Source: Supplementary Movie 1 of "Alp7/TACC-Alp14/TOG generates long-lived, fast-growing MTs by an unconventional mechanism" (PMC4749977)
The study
The authors study Alp14, a TOG-family microtubule-associated protein, and its TACC-family binding partner Alp7. They combine purified S. pombe tubulin and proteins in vitro with imaging of living S. pombe cells lacking either protein.

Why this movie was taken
It is the live-cell comparison of strains. Three panels are shown side by side, labelled in the frames: wild type (left), alp14 deletion (centre) and alp7 deletion (right). Microtubules carry GFP-tubulin and appear white on a dark background; the fainter signal fills the cell bodies. The structures of interest are interphase microtubule arrays (IMAs). Cells in early log phase lie on an agar pad and are filmed by spinning disc confocal microscopy with a 100x objective. The methods give 0.1 frames per second (one image every 10 s); no clock is printed. Cells were imaged at 26.5 °C or 35 °C; which applies here is not stated. The file has 29 frames. Scale bar 5 µm.

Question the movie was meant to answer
How do the number and the dynamics of interphase microtubules in cells lacking Alp14 or Alp7 compare with those in wild-type cells, and with each other?

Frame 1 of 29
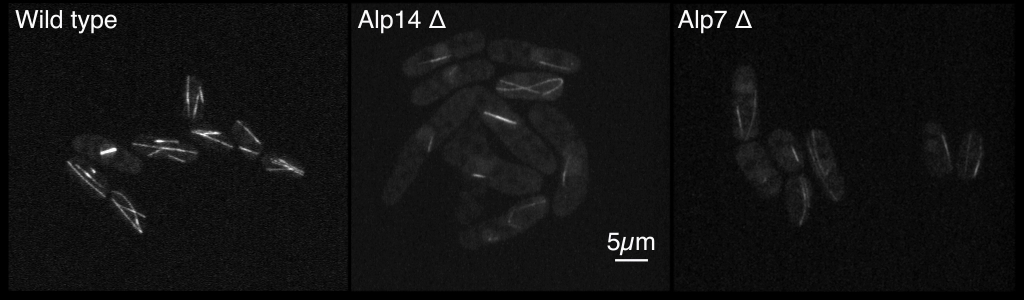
Fission yeast cells in interphase position the nucleus and mark their growing ends with a few microtubule bundles laid along the long axis. From other work, the minus ends overlap in antiparallel fashion near the nucleus, while plus ends grow toward the tips, undergo catastrophe and shrink back. Alp14, an XMAP215-family protein, binds tubulin through its TOG domains and speeds plus-end growth; Alp7 binds Alp14 and helps localise it to microtubules. Deleting each asks whether arrays need the polymerase, its partner, or both.

In this frame most wild-type cells hold roughly two to four bundles spanning much of the cell, with brighter stretches that are probably overlap zones. One wild-type cell is instead in mitosis: its tubulin is concentrated in a short, intense spindle of about 2.5 µm and its cytoplasmic array is gone.

Most alp14Δ interphase cells have only one bundle, often short and beside a rounded haze that is probably tubulin in the nucleus. One cell nevertheless has a long bundle bent around its tip and crossed by a second, so Alp14 is not strictly required for long microtubules. A thick, straight 5 µm rod in a cell without other microtubules may be a spindle. The alp7Δ cells carry one to three bundles, or none, some following the cell side. A single frame shows number, not dynamics.

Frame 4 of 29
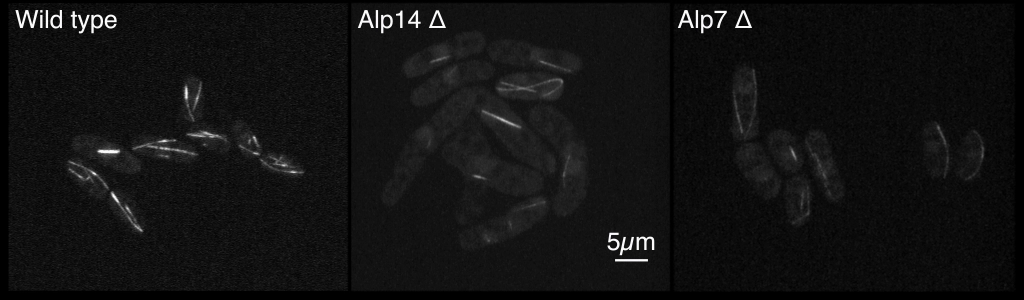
Wild-type microtubules turn over quickly: over these 30 s almost every interphase array is remodelled, but each cell still holds several bundles. In the lowest cell, the curved, crossing microtubule shrinks away within 10 s, while its neighbour later extends a curved one to the cell end. This fits dynamic instability, with plus ends switching independently. The mitotic spindle swings and lengthens from about 2.5 to 3.2 µm.

The alp14Δ arrays change far less. The crossing pair stays in place, its shorter bundle losing only a few tenths of a micrometre, and several neighbours hold the same single bundle. Shrinkage still occurs: one cell loses most of a hooked microtubule and another's short bundle dwindles. The thick rod lengthens from about 5 to over 6 µm, faster than the wild-type spindle at this moment; its cell shows no other array, which favours an elongating spindle.

The alp7Δ bundles are few but mobile: in the top cell one grows steadily toward the tip, by roughly 1 µm every 10 s, while microtubules in two other cells bow or bend around the cell end. Microtubules curving around tips are also reported for cells lacking this protein (PMC2705800). Few bundles therefore need not mean static ones, although movement through focus could mimic some changes.

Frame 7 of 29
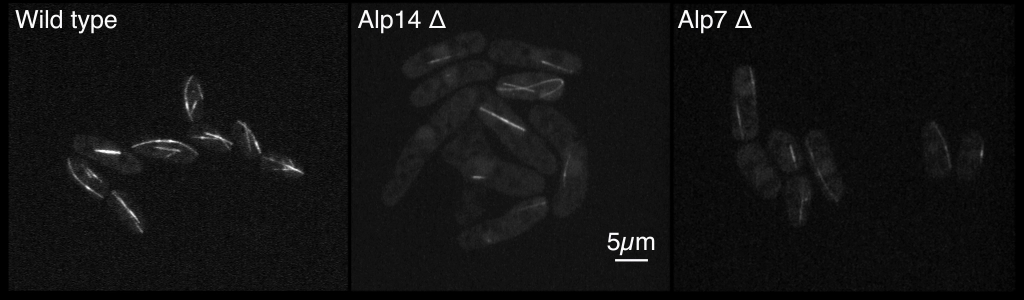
Wild-type plus ends behave independently even within one cell: in the central cell a bundle extends about 3 µm in the first 20 s, reaches the cell end and bows along the side. That is faster than published plus-end growth of about 3.5 µm/min (PMC4154295), so movement into focus may add to it. Its lower neighbour loses about 2.5 µm from one end within the first 10 s, and that end then stalls, which could mean shrinkage stopped at a stable overlap near the nucleus, though that is a guess. The mitotic spindle gains less than 1 µm.

In alp14Δ, the shorter crossing bundle is slowly losing length from both ends, now about 5 µm against 6 at the start, while the bundle bent around the tip persists. The lowest cell loses the last piece of its hooked microtubule. The rod lengthens by roughly 1 µm and its cell still has no other array, strengthening the spindle reading.

The alp7Δ microtubules again turn over: in the top cell one microtubule withdraws from the far cell end while its other end stays at the tip, and the rightmost cell's curved bundle is cut back from both sides to a bright stub. With so few bundles, each loss removes much of the array.

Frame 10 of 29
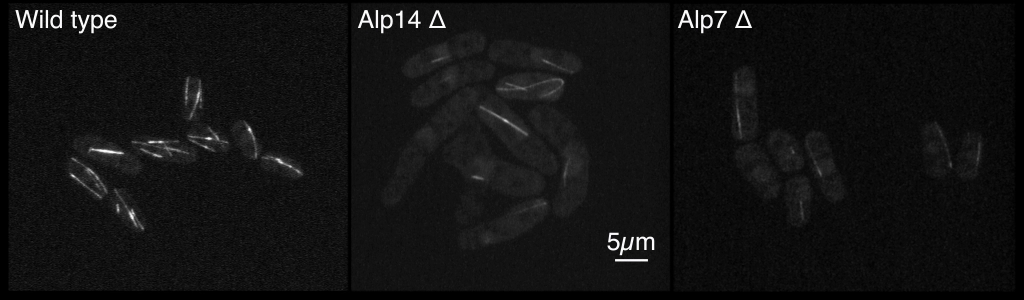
Wild-type interphase arrays are turning over by shrinking to short remnants and then refilling. In the central cell the bowed side bundle disappears and straighter bundles replace it; losing contact with the cell end would relieve the compression that bent it, though this is a guess. Its neighbour is cut back to short pieces around a bright stretch by 20 s, then shows long bundles again 10 s later, as expected if a stable overlap survives and templates regrowth. Gains near 2 µm in 10 s exceed typical plus-end growth, so movement into focus probably contributes. The mitotic spindle now speeds up, from about 3.6 to 4.9 µm in 30 s; sliding apart of its halves in anaphase B would explain this.

In alp14Δ, the shorter crossing bundle keeps retracting slowly from both ends, to about 3.5 µm, as expected of an antiparallel bundle with plus ends at both ends, but without the sudden collapses of wild type. Most neighbours keep their single bundle. The rod gains somewhat under 1 µm and has a brighter middle, suggesting a spindle midzone.

In alp7Δ, one cell's short bright bundle dwindles to a faint stub, leaving almost no array, while the rightmost cell's stub lengthens again. Regrowth therefore still appears possible without Alp7.

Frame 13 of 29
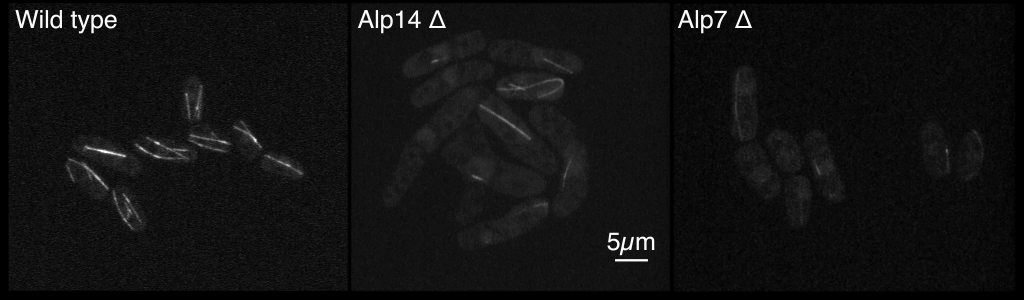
Wild-type cells keep rebuilding while they lose microtubules. In the lowest cell, a remnant of about 1 µm lengthens in every frame until it runs most of the cell length and bows along the side. Its overall gain is too fast for one plus end, so both ends probably grow while more of the bundle enters focus. The neighbouring cell loses about 4 µm of a side bundle within 20 s, most of it in one 10 s step, as expected after catastrophe, while its other bundle persists. The mitotic spindle lengthens by about 1.3 µm, still at its faster pace.

In alp14Δ, the short crossing bundle continues its slow two-ended retraction, to roughly 3 µm, while the bundle bent around the tip stays. The upper-left bundle shrinks to a stub and the lowest cell's bundle shortens and fades, but two other cells hold their bundles unchanged. The presumed spindle gains about 1 µm, slightly less than the wild-type one.

In alp7Δ, the lowest cell's bundle nearly vanishes and the left cell of the separate pair keeps roughly half of its bundle, though its neighbour shows a faint curved one by the end; the top cell's bundle reaches the tip. Loss of the few bundles present, with slow or infrequent replacement, could explain the sparse mutant arrays.

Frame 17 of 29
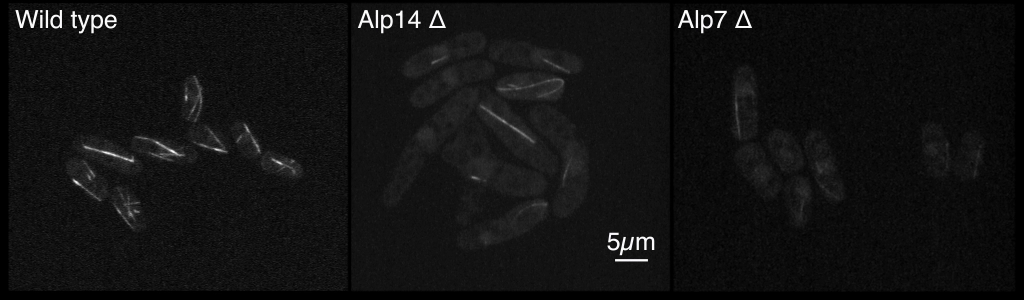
Wild-type arrays keep several microtubules while individual arms come and go. In the uppermost cell one bundle loses about 2 µm in the last 10 s, back to its bright stretch, which supports shrinkage stopping at a stable overlap; beside it, a short microtubule lengthens over 20 s. The cell with a microtubule curled around its end loses the curl. In the lowest cell, short microtubules fan out from a bright focus, some nearly crosswise, perhaps new growth from a nucleating site or pivoting of released arms. The spindle lengthens by about 1.7 µm, and a short spur appears at one pole, probably an astral microtubule.

In alp14Δ, the short crossing bundle retracts to under 2 µm, while the long bundle's free end creeps outward. The upper-left stub regains about 1 µm and the lowest cell's bundle regrows by roughly 2–3 µm into a curve. Regrowth without Alp14 is thus possible. The presumed spindle now gains only about 0.6 µm, well behind the wild-type one.

In alp7Δ, the left cell of the separate pair loses nearly all its remaining bundle without visible replacement. The top cell's bundle draws back from the tip and partly re-extends, and a cluster cell sends a faint bundle along its side toward one end, so growth has not stopped.

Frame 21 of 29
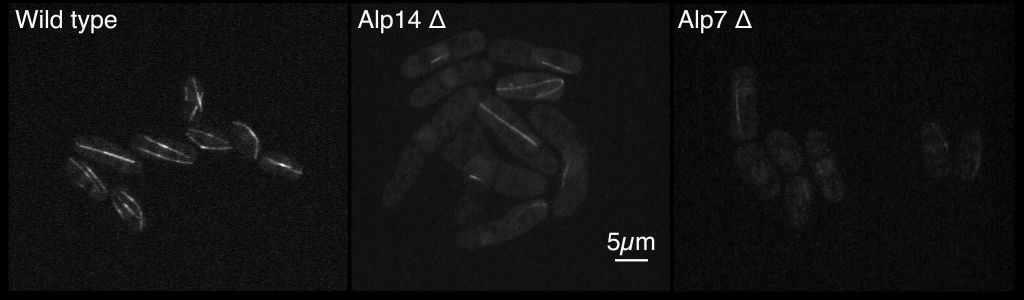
Wild-type cells are restoring lengthwise arrays as misdirected microtubules are lost. In the lowest cell, the crosswise microtubule loses about 2 µm in one 10 s step, dwindles and is gone by the end, while bundles lying along the cell persist or lengthen. Selective survival of arms aligned by the cell's shape is a plausible explanation. The neighbouring cell abruptly loses about 3 µm of its side bundle, while its short pair extends within 20 s. In the central cell, a short bundle becomes nearly cell-length over 30–40 s, so growth looks slower than shrinkage. The polar spur vanishes within 20 s, as a dynamic astral microtubule could, and the spindle gains somewhat under 1 µm, its fast phase apparently ending.

In alp14Δ, the short crossing bundle dwindles to a small spot beside the persisting long one, and the lowest cell keeps its thin curved bundle. The presumed spindle lengthens by roughly 0.8 µm.

In alp7Δ, the top cell's bundle shrinks to a short piece and then re-extends from it toward the nucleus, so a surviving remnant can seed regrowth here too. The others show only short or faint bundles, without wild-type-like refilling. Weak signal could hide some microtubules.

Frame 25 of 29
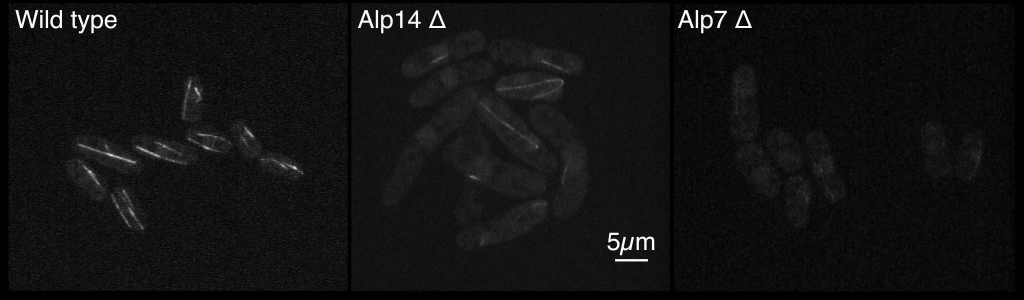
Wild-type arrays are cycling between short remnants and refilled cells. In the central cell, one bundle collapses from both sides to its bright middle within 10 s, losing roughly 6 µm, then extends again from that place 10 s later, while its companion stays long. Two cells to its right do the same in the same frame. A surviving overlap that seeds regrowth fits this, but the coincidence, and recovery of several micrometres in 10 s, suggest that a shared focus shift contributes. The lowest cell passes through short pieces and ends with two long parallel bundles; the uppermost builds two, then loses most of one. The spindle lengthens only slightly, and a short microtubule appears beside its middle, perhaps from the equatorial nucleation site known to form late in mitosis (PMC2989437).

In alp14Δ, the last spot of the short crossing bundle disappears. It has taken about 4 min to lose 6 µm, under 1 µm/min per end, whereas wild-type microtubules typically shrink at about 12 µm/min (PMC4154295). The presumed spindle lengthens by about 0.6 µm while its outer parts dim.

In alp7Δ, the top cell's bundle withdraws from one cell end and fades until little remains above the haze, though bleaching or focus could contribute; the rightmost cell keeps a faint curved one.

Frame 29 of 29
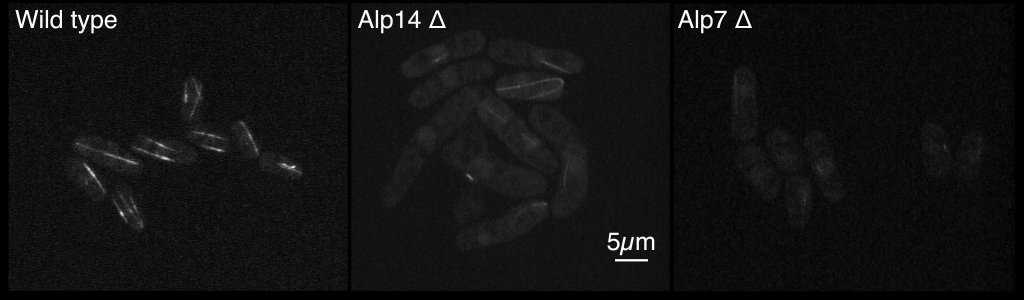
Wild-type interphase cells are still taking arrays apart and rebuilding them at the end. In the lowest cell, one bundle is cut back to short pieces within 20 s while the other grows against the cell end and bows strongly, as expected under compression. It then straightens and shortens as several short microtubules refill the other side. In the central cell, one bundle loses its outer half within 10 s, keeps its bright stretch, and is long again 10 s later. The mitotic spindle gains little more than 0.5 µm and one half dims, probably losing microtubules.

In alp14Δ, the presumed spindle parts in the middle and leaves two faint stubs pointing inward from rounded patches, probably the daughter nuclei. This confirms a late-anaphase spindle coming apart. A short bright rod in a misshapen cell swivels but keeps its length, and the bundle bent around the tip persists.

In alp7Δ, the top cell's bundle returns on the nuclear side, and the rightmost cell's lengthens to several micrometres before almost vanishing within 20 s.

Across the movie, both mutants hold fewer microtubules than wild type, but differently: at least five alp14Δ cells keep one bundle from start to end with slow changes, whereas alp7Δ bundles keep growing and shrinking. Stronger bleaching in alp7Δ limits rate comparisons.

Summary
Fission yeast interphase arrays keep a stable architecture while their individual microtubules turn over. In wild type, bundles ran lengthwise, bowed at cell ends, shrank to bright, probably overlapping stretches and extended again. This recurred through the whole 280 s, clearly at about 80–90 s and 210–240 s, so most cells kept two to four bundles.

Without Alp14, most interphase cells held one bundle, and at least five kept it from start to end. In the cell with a crossing pair, the shorter bundle retracted slowly from both ends, from about 6 µm to nothing by 240 s, while the long one stayed bent around the tip and its free end crept out by about 2 µm. Two other bundles shortened and regrew by 1–3 µm (about 90–160 s).

Without Alp7, the one to three bundles present at the start grew, bowed and shrank. By 120–200 s several cells had only faint or short ones, but the top and rightmost cells still re-extended bundles up to 250–270 s.

A wild-type spindle lengthened slowly from 2.5 to about 3.6 µm in 60 s, then quickly to about 8 µm by 160 s, then slowly to 9–10 µm. The alp14Δ spindle grew from about 5 to 11–12 µm by 250 s and parted in the middle by 270 s, leaving two stubs.

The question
The movie answers partly. It answers well for number: wild-type interphase cells hold more microtubules than either mutant (frames 1, 7 and 13), and the two mutants are similarly sparse at the start. Other work agrees: cells lacking Alp7 have fewer bundles (PMC2705800), and Alp14 supports both nucleation and growth in interphase (PMC6834199).

For dynamics, wild type combines frequent rapid shrinkage with refilling (frames 7–13 and 21–29). The mutants differ: alp14Δ bundles are few, long-lived and slow to change, whereas alp7Δ bundles are few but still grow and shrink within 10–20 s. Fewer than ten cells per strain, one focal view, different brightness and bleaching (the haze falls by about 40% in alp7Δ, less in the others) keep this tentative. Catastrophe and rescue frequencies cannot be derived reliably. Poor nucleation, slow growth and failure to replace lost bundles remain possible causes of the low number.

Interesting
1. The short alp14Δ bundle lost under 1 µm/min per end (frames 1–25), against about 12 µm/min for shrinking wild-type microtubules elsewhere (PMC4154295), and the long bundle grew at about 0.4 µm/min. Without the polymerase, ends may idle, and crosslinkers may protect the bundle. The rates are clear, the cause unknown. Photobleaching marks with an Ase1 marker would test this.

2. Growth and spindle speeds are high. An alp7Δ end grew at more than 6 µm/min (frames 1–4), and the wild-type spindle reached about 2.5 µm/min (frames 7–17), against 3.5 µm/min for wild-type growth (PMC4154295) and 1.2 µm/min for anaphase B at 25 °C (PMC8205488). Anaphase speed rises with temperature up to 35 °C (PMC10823497), so the warmer condition may apply, or frames may be more than 10 s apart. A printed clock would decide. The alp14Δ spindle began at a similar speed, then slowed to about 1.4 µm/min; one spindle per strain allows no comparison.

3. A bright 1.5 µm rod in a misshapen alp14Δ cell kept its length and then swivelled (frames 26–28). It may be a stable interphase remnant or a short, stalled spindle; alp14Δ spindles near 1.5 µm are known at 36 °C (PMC6834199). Pole and nuclear envelope markers would separate these, and would also show whether the rounded haze in the mutants is nuclear tubulin.

